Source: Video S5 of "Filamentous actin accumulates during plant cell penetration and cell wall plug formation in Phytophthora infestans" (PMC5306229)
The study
The authors use live imaging to follow filamentous actin in P. infestans, the oomycete that causes potato late blight, in germ tubes, in appressoria (infection structures formed at the swollen tip of a germ tube emerging from a cyst) and during plant cell infection.

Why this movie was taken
It is part of the description of appressoria on an artificial surface, apparently without plant cells. The strain expresses Lifeact-eGFP, which labels filamentous actin (white); a limited unbound amount faintly stains cytoplasm and nucleus. Earlier work in this strain described actin cables and dot-like actin plaques. Single panel; each frame is a maximum-intensity projection of a spinning disk confocal Z-stack (0.5 µm steps), one per 60 s, 12 frames, clock 00:00 to 11:00 min. Scale bar 5 µm according to the matching caption.

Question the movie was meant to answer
What happens over time to the shape of an appressorium and to the actin organization within it?

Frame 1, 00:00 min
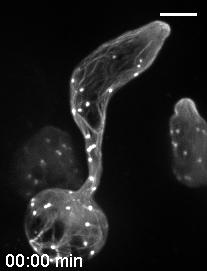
A germinated *P. infestans* cyst has sent out a narrow germ tube whose far end has swollen into an elongated appressorium, the structure that breaches the plant surface on a host. The cyst lives on its reserves, so cytoplasm normally moves forward into the appressorium while vacuoles fill the space left behind. Turgor pushes on the wall everywhere, and shape depends on where the wall yields and where new wall material is delivered. In other tip-growing cells, actin helps deliver vesicles and may support the soft apex. Here, without a plant cell, the movie asks whether the appressorium still changes shape and whether its actin reorganizes with it.

At the start, the cell is already polarized. Lifeact-eGFP is enriched at the narrowed appressorium apex, probably a fine filament meshwork at the likely growth site, although crowded cytoplasm could add to the haze. Long cables run through the swelling and converge into the germ tube. Plaques dot the cyst, tube and rear of the appressorium, but are absent from the apex. Dark, probably vacuolar spaces in the cyst are crossed by actin-lined strands, so the cyst still holds cytoplasm. A neighbouring cell bears a short protrusion with a similar apical enrichment.

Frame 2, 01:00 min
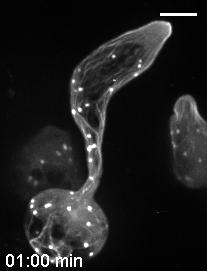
The fixed and the mobile parts of the actin cytoskeleton separate within this first minute. Most plaques in the cyst, germ tube and appressorium keep their places, so they are probably anchored at the cortex rather than carried by streaming. The finer actin turns over or moves: strands crossing the cyst shift as the dark vacuolar spaces change shape, and cables inside the appressorium rearrange.

The main appressorium is already extending: its apex moves forward by about 0.2 µm and stays blunt, its width at the very tip hardly changed. Lifeact-eGFP now forms a sharper, brighter line along the apical cortex, so filaments may be assembling beneath the plasma membrane where the wall yields, although one interval cannot establish a lasting change.

The neighbouring cell grows faster. Its protrusion lengthens by roughly 0.4 µm, keeps an actin-rich rim and now shows cables running back from it, a layout that could deliver vesicles to an expanding wall. Its plaques remain behind in the cell body.

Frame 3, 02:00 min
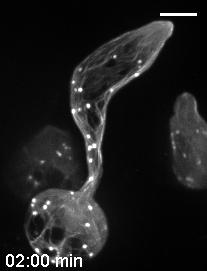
The appressorium apex creeps forward by about 0.3 µm without a plant to push against, while its cortical actin thins. The sharp line of Lifeact-eGFP under the apex has faded to a weaker rim with haze behind it, so the previous minute's sharpening was not a steady build-up. Apical filaments probably turn over within a minute, and slow expansion does not seem to need a constantly bright rim.

Behind the apex, cables reorganize. Those along the concave flank look gathered into a denser bundle, and wavy filaments now cross the darker interior, perhaps bent by moving organelles.

Most plaques hold position, but not all last: a small one in the appressorium and one in the cyst disappear, and another in the appressorium dims, which suggests disassembly, although loss from the imaged volume is possible.

The neighbour's protrusion lengthens by a similar amount and tapers, while its cables become indistinct. Its cable array is therefore also short-lived, unless focus shifted.

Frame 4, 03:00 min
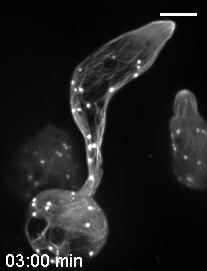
The appressorium keeps extending at about the same slow pace, roughly 0.2 to 0.3 µm, and its apex narrows as Lifeact-eGFP sharpens again into a thin cortical line. Apical actin therefore fades and returns within minutes while growth continues, which fits repeated filament turnover at the tip. The bundle along the concave flank has thinned, so that gathering was temporary, and finer wavy filaments cross the interior.

The neighbour's protrusion advances by 0.4 to 0.5 µm, its largest step so far, and regains both its actin cap and lengthwise cables, again suggesting short-lived arrays.

In the cyst, the dark, probably vacuolar spaces change shape: the one at the side rounds out against a curved actin-lined strand, while another broadens at the base. Vacuoles may be enlarging or fusing as cytoplasm leaves.

Most plaques stay put, but one near the cyst base vanishes, one in the appressorium dims, and a faint one near the concave flank brightens. Anchored plaques thus seem to gain as well as lose actin, though focus could contribute.

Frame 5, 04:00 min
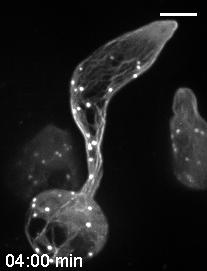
The cyst reorganizes its actin most in this interval. A long cable now runs from the germ tube base across the cyst, in line with the strand beside the side vacuole, which was curved a minute ago and is now straighter. Filaments probably bundled or aligned along a cytoplasmic strand under tension, forming a possible transport track toward the tube, though no cargo is visible. The central dark space, probably vacuole, is larger and clearer, with a thin strand across it, consistent with vacuoles expanding as cytoplasm leaves.

The appressorium advances by another 0.3 µm or so and keeps its tapered apex, while its cortical Lifeact-eGFP line softens again. Wavy cables behind it gather toward the concave flank.

Most plaques stay anchored, but one of a cyst pair disappears, a faint one appears near the tube base, and one in the appressorium dims. One in the germ tube shifts about 0.4 µm forward, so anchoring is not absolute.

The neighbour's protrusion lengthens slightly as its cap dims.

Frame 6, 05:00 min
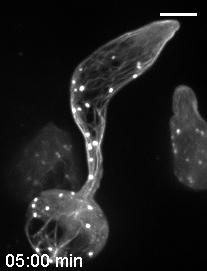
The cyst dismantles or moves its long cable within a minute, so this possible track toward the germ tube was short-lived. Its stretch near the tube base is gone, while the strand beside the side vacuole persists. Lifeact-eGFP now concentrates in a patch of short bundles mid-cyst, and the strand running up from the cyst base has thickened, so filaments probably rebundled along other cytoplasmic strands. Haze covers part of the central dark space, so its earlier clearing was not steady vacuole expansion; cytoplasm may have shifted across it.

The appressorium extends by another 0.3 µm or so, ending in a slightly narrower nose. Its apical actin is still diffuse, while finer cables spread through the interior and run lengthwise along the concave flank. Growth thus continues as the cables rearrange.

Most plaques stay put. The faint one on the cyst near the tube base brightens and a nearby one in the cyst shrinks, again suggesting that anchored plaques exchange actin. The neighbour's protrusion lengthens by about 0.3 µm as its cables blur.

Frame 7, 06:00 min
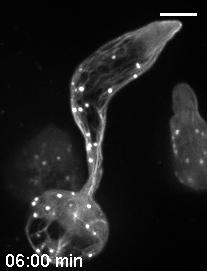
The cyst focuses its mid-cyst actin patch into a small star: short filaments radiate from a bright point, and one straight thread runs to a plaque. Filaments probably bundled around a shared site, perhaps an organelle or a junction of cytoplasmic strands, though chance crossings in projection could look similar. The strand beside the side vacuole now branches, and the one across the central dark space has gone or moved, so these strands are still being remodelled.

Plaques change too. A bright one near the germ tube base disappears while cables there draw into a denser bundle, one higher up shrinks, and a new one appears in the cyst beyond the star's thread. Most others hold position.

The appressorium advances another 0.3 µm or so, its cortical Lifeact-eGFP line sharpening again at the nose. Where it joins the tube, a dark, probably vacuolar space clears as cables move to its sides. The neighbour's protrusion lengthens similarly without a bright cap.

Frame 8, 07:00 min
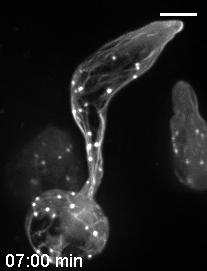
The cyst now shows the clearest sign that its plaques are built and dismantled in place. A faint one near mid-cyst becomes bright, as does one beside the side vacuole, and the new one beyond the star's thread grows as its neighbour on that thread shrinks. The bright plaque near the tube base is gone, and two small ones appear in the lower germ tube. Actin probably assembles at cortical sites over about a minute, though some could have moved into view.

The star opens into a bent bundle with one arm toward the tube base and the other still reaching the plaque, so its focus was brief. Cytoplasm partly covers the central dark space again as the strand beside the side vacuole curves.

The appressorium gains about 0.2 µm, and Lifeact-eGFP thickens into a bright cap confined to the nose, perhaps marking where growth is focused. Haze behind it thins, exposing lengthwise cables nearer the apex. The neighbour's protrusion lengthens similarly, still without a bright cap.

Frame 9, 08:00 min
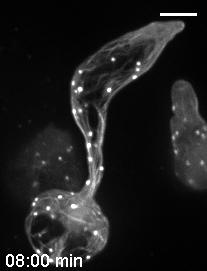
The cyst remodels its cytoplasmic strands again, and most of the actin-lined strand beside the side vacuole is lost. Only a short branched piece remains in a larger dark space, so the strand probably broke or retracted as vacuoles moved together or fused. The bent bundle has lost its arm toward the tube base, leaving one straight thread mid-cyst.

Plaques again appear to assemble and disassemble in place. The two small ones in the lower germ tube become bright, supporting growth over about two minutes, while one higher in the tube, one where the tube meets the appressorium and one on the cyst's thread fade. A plaque brightens at the rear of the appressorium, and a close pair farther forward, near the concave flank, separates by about 0.4 µm, so some can move. The neighbour gains one at its protrusion's base, still behind the growing end.

The appressorium advances only about 0.15 µm as its bright cap disperses into haze, so the cap was another brief apical assembly and did not bring faster growth. Behind it, a dark, probably vacuolar space clears, edged by curved cables.

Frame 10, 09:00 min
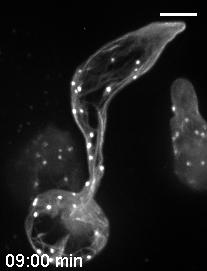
The cyst continues to break down cytoplasmic strands. The one rising from its base thins to a point and loses most of its contact with the cytoplasm above, so the dark, probably vacuolar spaces on either side come closer to merging. The mid-cyst thread shrinks to a short rod with a faint tail, while cables from the germ tube now fan into the cyst. This may renew a track toward the tube, but earlier ones lasted only minutes. In the tube, cables draw apart around a narrow dark space.

Several plaques lose actin: the large mid-cyst one shrinks sharply, a smaller one beside the side vacuole disappears, and some in the appressorium dim. A cyst pair now appears as one elongated body, through merging or overlap in projection.

The appressorium gains only about 0.15 µm, even as Lifeact-eGFP sharpens along its apical cortex, so a stronger rim does not mean faster growth. The neighbour's protrusion gains about 0.2 µm without a bright cap, while the new plaque at its base brightens.

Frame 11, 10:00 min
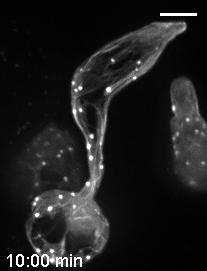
The cyst restores the cytoplasmic bridge it had nearly lost. The strand rising from its base again reaches the cytoplasm above as a narrow, continuous line, so the dark, probably vacuolar spaces on either side stay apart. Last minute's thinning was thus reversible, perhaps because the strand was refilled or shifted back. The mid-cyst rod is now a straight bar about 2 µm long, so filaments probably lengthened or bundled along its faint tail, while the cable fan from the germ tube blurs.

The elongated plaque body resolves into two dots, so last minute's view was probably overlap rather than merging. The plaque that had grown beyond the star's thread, toward the side cortex, loses its compact core and spreads into a diffuse patch, which fits disassembly although a focus shift could contribute. The shrunken mid-cyst plaque persists as a small dot.

The appressorium barely advances, by roughly 0.1 µm, as its cortical Lifeact-eGFP line softens; extension seems to have slowed since about seven minutes. The neighbour's protrusion gains about 0.15 µm, less than in most earlier minutes, so both cells now extend more slowly.

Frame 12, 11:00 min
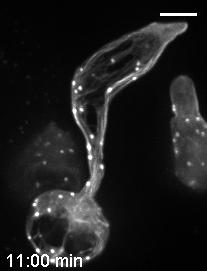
The appressorium ends the movie still extending, but only by about 0.15 µm, with diffuse Lifeact-eGFP filling the nose behind a thin cortical rim and no plaque there. Its apex has advanced about 2.3 µm since the start, so even without a plant cell it draws out a narrow nose while apical actin repeatedly sharpens and fades. Along the concave flank, cables gather into a bright bundle leading toward the germ tube. The neighbour's protrusion adds about 0.3 µm, again without a bright cap.

Plaques keep exchanging actin behind both growing ends. In the cyst, the small mid-cyst one below the tube base disappears, about four minutes after it first brightened, the plaque at the top edge of the side vacuole shrinks and another appears on the side cortex. In the appressorium, one of a close pair brightens as its partner dims, and the neighbour gains one at its protrusion's base.

The cyst's straight bar persists but tilts, so it is probably a bundle pushed by moving cytoplasm. The wavy filament beside the shrinking plaque is gone, while the bridge between the dark, probably vacuolar spaces holds as a thin strand.

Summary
The germinated cyst supplies a polarized cell: turgor probably drives expansion where the apical wall yields, while actin may guide delivery and support the apex. At 00:00 the appressorium has a blunt apex enriched in Lifeact-eGFP, cables running back into the germ tube, and plaques only behind the apex. By 11:00 the apex has advanced about 2.3 µm and become a narrow nose: about 1 µm behind the tip, its width falls from roughly 4 to 2 µm. The swelling keeps its shape and the older wall just behind the first apex does not shrink, so the nose is new growth at a smaller width. Extension slows from about 0.27 to 0.15 µm per minute after roughly 07:00. The neighbour's protrusion gains about 3 µm and slows from about 0.32 to 0.20 µm per minute.

Apical actin alternates between sharp rim (01:00, 03:00, 06:00, 09:00), cap (07:00) and haze. Cables rearrange each minute, whereas many plaques hold position and others appear or fade. In the cyst, small dark, probably vacuolar spaces give way to two large ones separated by a thin strand.

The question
The movie answers the descriptive question clearly and the causal one only partly. Without visible plant cells, the appressorium changes from blunt (00:00) to tapered (03:00, 06:00), then to a drawn-out nose (08:00, 11:00). Actin stays regionally organized: the apex holds rim or haze without plaques, lengthwise cables lie behind it, and plaques occupy the rear. Within that plan, apical actin sharpens and fades, and cables end more gathered along the flanks (11:00). No lasting star of cables forms at the apex. In P. infestans such asters appear where the tip presses on a surface, whereas non-invasive tips carry a finer mesh [PMC9187236], so this nose is probably growing without strong resistance. The movie cannot show whether actin shapes the nose, because nothing was perturbed. Crowded cytoplasm may add to apical haze, although a free-GFP control in that study showed virtually no tip increase before penetration. One appressorium and one partly visible neighbour are a small sample.

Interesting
1. The plaque-free apical zone lengthens from roughly 6 to 8.5 µm because the foremost lasting plaques stay put as the nose extends. In the neighbour, plaques appear at the protrusion's base (08:00, 11:00). In another movie of the study, an appressorium that hardly expands carries plaques within about 1 µm of its apex. Plaques may assemble only on older, stiffer wall. The pattern is fairly certain, the cause a guess. Test: track plaques alongside wall stains or local stiffness measurements.

2. Minute by minute, apical actin strength does not predict extension: the bright cap at 07:00 is followed by slower growth. Over the whole movie, however, the neighbour's cap and growth decline together, so a slower link remains possible. Apical actin may shape or focus expansion rather than set its pace; latrunculin B blunts tips that are invading a surface [PMC9187236]. Confidence is moderate, since eleven intervals could miss fast cycles. Test: image every few seconds with a cytoplasmic reference, then apply low-dose latrunculin to freely growing noses.

3. The cyst's dark spaces consolidate while its actin-lined strands break, rebundle and, once, reconnect. Actin may keep transport routes open as cytoplasm leaves. Consolidation is likely; vacuole identity and actin's role are unproven. Test: co-image a tonoplast marker and organelles, with and without actin inhibitors.

